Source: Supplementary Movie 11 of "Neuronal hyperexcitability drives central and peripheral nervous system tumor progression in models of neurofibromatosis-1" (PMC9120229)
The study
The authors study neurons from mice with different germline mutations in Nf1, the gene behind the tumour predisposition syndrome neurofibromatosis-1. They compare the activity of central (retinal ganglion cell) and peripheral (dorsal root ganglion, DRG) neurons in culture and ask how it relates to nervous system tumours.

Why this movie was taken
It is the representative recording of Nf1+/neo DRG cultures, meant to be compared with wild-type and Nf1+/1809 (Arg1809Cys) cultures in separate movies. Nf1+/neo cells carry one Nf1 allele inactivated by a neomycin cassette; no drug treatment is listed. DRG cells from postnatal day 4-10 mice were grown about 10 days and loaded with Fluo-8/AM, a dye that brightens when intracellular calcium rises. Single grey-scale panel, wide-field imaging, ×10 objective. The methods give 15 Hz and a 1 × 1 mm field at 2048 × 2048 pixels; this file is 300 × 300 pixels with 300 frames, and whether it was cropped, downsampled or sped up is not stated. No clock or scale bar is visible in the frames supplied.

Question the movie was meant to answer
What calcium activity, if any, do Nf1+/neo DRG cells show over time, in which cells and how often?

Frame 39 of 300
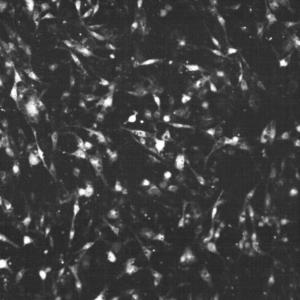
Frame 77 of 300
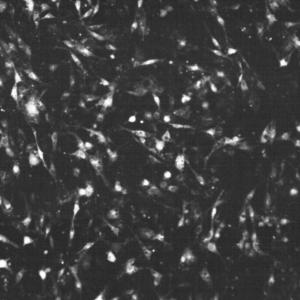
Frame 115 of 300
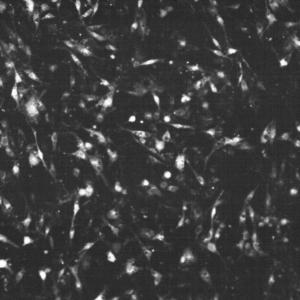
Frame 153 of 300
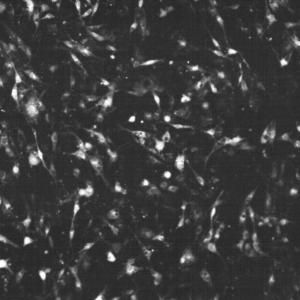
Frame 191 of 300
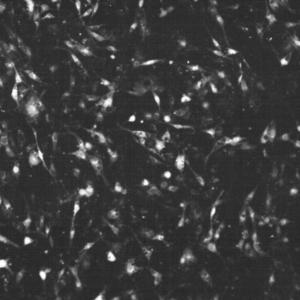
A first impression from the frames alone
One cell runs a nearly clock-like slow calcium rhythm that its touching neighbour ignores. The cell peaks near frames 39, 97, 165 and 232 and is levelling off in a fifth rise at 300. The last three gaps are 68, 67 and about 68 frames. Each rise creeps up and then steepens, and no other cell follows. Such regularity suits a cell-autonomous oscillator. In other work, store-release oscillators in glia and bursting neurons can both produce repeating calcium cycles. If every frame was kept at 15 Hz the period is about 4.5 seconds, which would be brisk for a glial store oscillator; a longer true interval would fit one better. The rhythm is well supported; cell type and any link to Nf1 are not.

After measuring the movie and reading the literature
The slow-pulsing cell is the paper's plotted example
One cell in this culture of mouse sensory ganglion cells really does brighten about every 40 seconds while its neighbour does not, but the paper almost certainly already plots this same rhythm as its example of an active Nf1-mutant neuron.

What cannot be settled comes first: this one cell has no marker, no drug test and no longer recording, so its type and what drives it are untested.

Dissociated ganglion cultures can hold neurons alongside Schwann, satellite and fibroblast-like cells, and slow calcium waves are known in several such types. The claim was that one plump cell pulses regularly while the cell touching it stays quiet.

That is seen. On pixels that never saturate, brightness peaks at frames 40, 97, 165 and 232, with a fifth rise still climbing at the end. The touching cell correlates weakly (at most 0.39 at any lag) and swings about a fifth as much. Background and nearby cells do not follow. In raw traces, 57 of 57 sites with this timing belong to the cell's immediate surroundings; after detrending one passing site lay 92 pixels away, so "no other cell" should read "no convincing other cell". "Clock-like" rests on three gaps: 57, 68 and 67 frames.

The paper already plots it. The middle trace of Fig. 5B, labelled Nf1+/neo, matches on 4 of 4 peaks within 1 frame and 4 of 4 troughs within 2, and shares the cut-off fifth rise. Points read from the figure correlate 0.987 with the detrended trace; the best time shift is zero. No site in five other DRG movies has this timing, and the best shape match there is 0.82. Against the match, the figure's amplitude is about 15-20% while the movie shows 33-44%, and the figure's baseline is flat. Different region, offset or detrending would explain that, but this is inference. I also failed to find the other Fig. 5B and 5D traces in their movies.

The figure's scale bar and 3 min legend imply about 0.6 seconds per frame. The period is then 34-41 seconds, not 4.5, and each wave lasts about 8-12 seconds at half-prominence.

The authors count such waves as action potentials and report none after TTX or lamotrigine. Their electrode spikes last about a millisecond, so each wave must be a burst or a store-release cycle (inference). Twelve weaker repeating sites appear in the TTX movie, but they are unidentified and contradict the paper's zero counts only if they are neurons. Similar slow oscillations are reported in Schwann cells and in TTX-treated striatal neurons.

Looser repeating signals occur in 5 of 5 other movies, wild type included, so one field per genotype gives no link between regularity and Nf1. The finding is real and ordinary: it is the published example.

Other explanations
1. Lamp, focus, drift or compression artefact: <2%. Neighbours and background do not follow and drift is sub-pixel. 
2. Slow bursts of sodium-channel-dependent firing in a neuron, the authors' reading: about 55%. For: Fig. 5D shows zero events after TTX (n=9) and lamotrigine (n=14); cultures contain peripherin/Islet-1 neurons. Against: waves last several seconds with a slow foot, whereas electrode-recorded DRG spikes last about 1 ms (Suppl. Fig. 6A). Not tested on this cell. 
3. Store-release oscillation in a neuron or a non-neuronal cell: about 40%. For: roughly 40 s period, slow ramp, and 12 repeating sites in the TTX movie, e.g. y33,x29 at 54, 141, 211, 276. Against: the paper's own zero counts in TTX; those sites are mostly weak, unidentified, and were not tested against focus change. 
4. Chance: with 227 candidate cells in the field, one fairly regular cell could be selected by eye; three gaps cannot show a true clock.

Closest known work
PMC9120229 (opened, read in part) is nearest: same genotype and almost certainly the same cell, plotted in Fig. 5B. It counts events as action potentials. What remains unstated in the parts read is only the quiet neighbour and the regularity. 
PMC12950554 (opened, read in part): spontaneous calcium oscillations in Schwann cells of DRG cultures; a known kind of event in a non-neuronal cell, different model. 
PMC6927941 (opened, read in part): slow store-dependent calcium oscillations in striatal neurons in TTX; far slower (about 1.3 mHz) and central. 
PMC10060658 (opened, read in part): electrically evoked oscillating transients in iPSC astrocytes with sensory neurons; not spontaneous. 
PMC10564127 (abstract only): spontaneous calcium transients in zebrafish DRG satellite glia.

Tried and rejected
Flicker, drift, duplicated frames and saturation as the source of the rhythm. Coupling to the neighbour at lags to 30 frames: best r 0.39, weak, not wholly excluded. Same timing in five other DRG movies: 0 of 5, while the same search finds the cell in the main movie. Circular-shift control of the figure match. The WT and 1809 traces of Fig. 5B in movies 10 and 12: only weak 4-6% hits, and the Fig. 5D vehicle trace in movie 13: no hit; so those published traces were not located, which counts mildly against assuming that figure and movie always match. Counting rhythmic cells by genotype: dropped, since there is one field each and regular low-threshold sites (gap CV <0.12) appear in every movie.

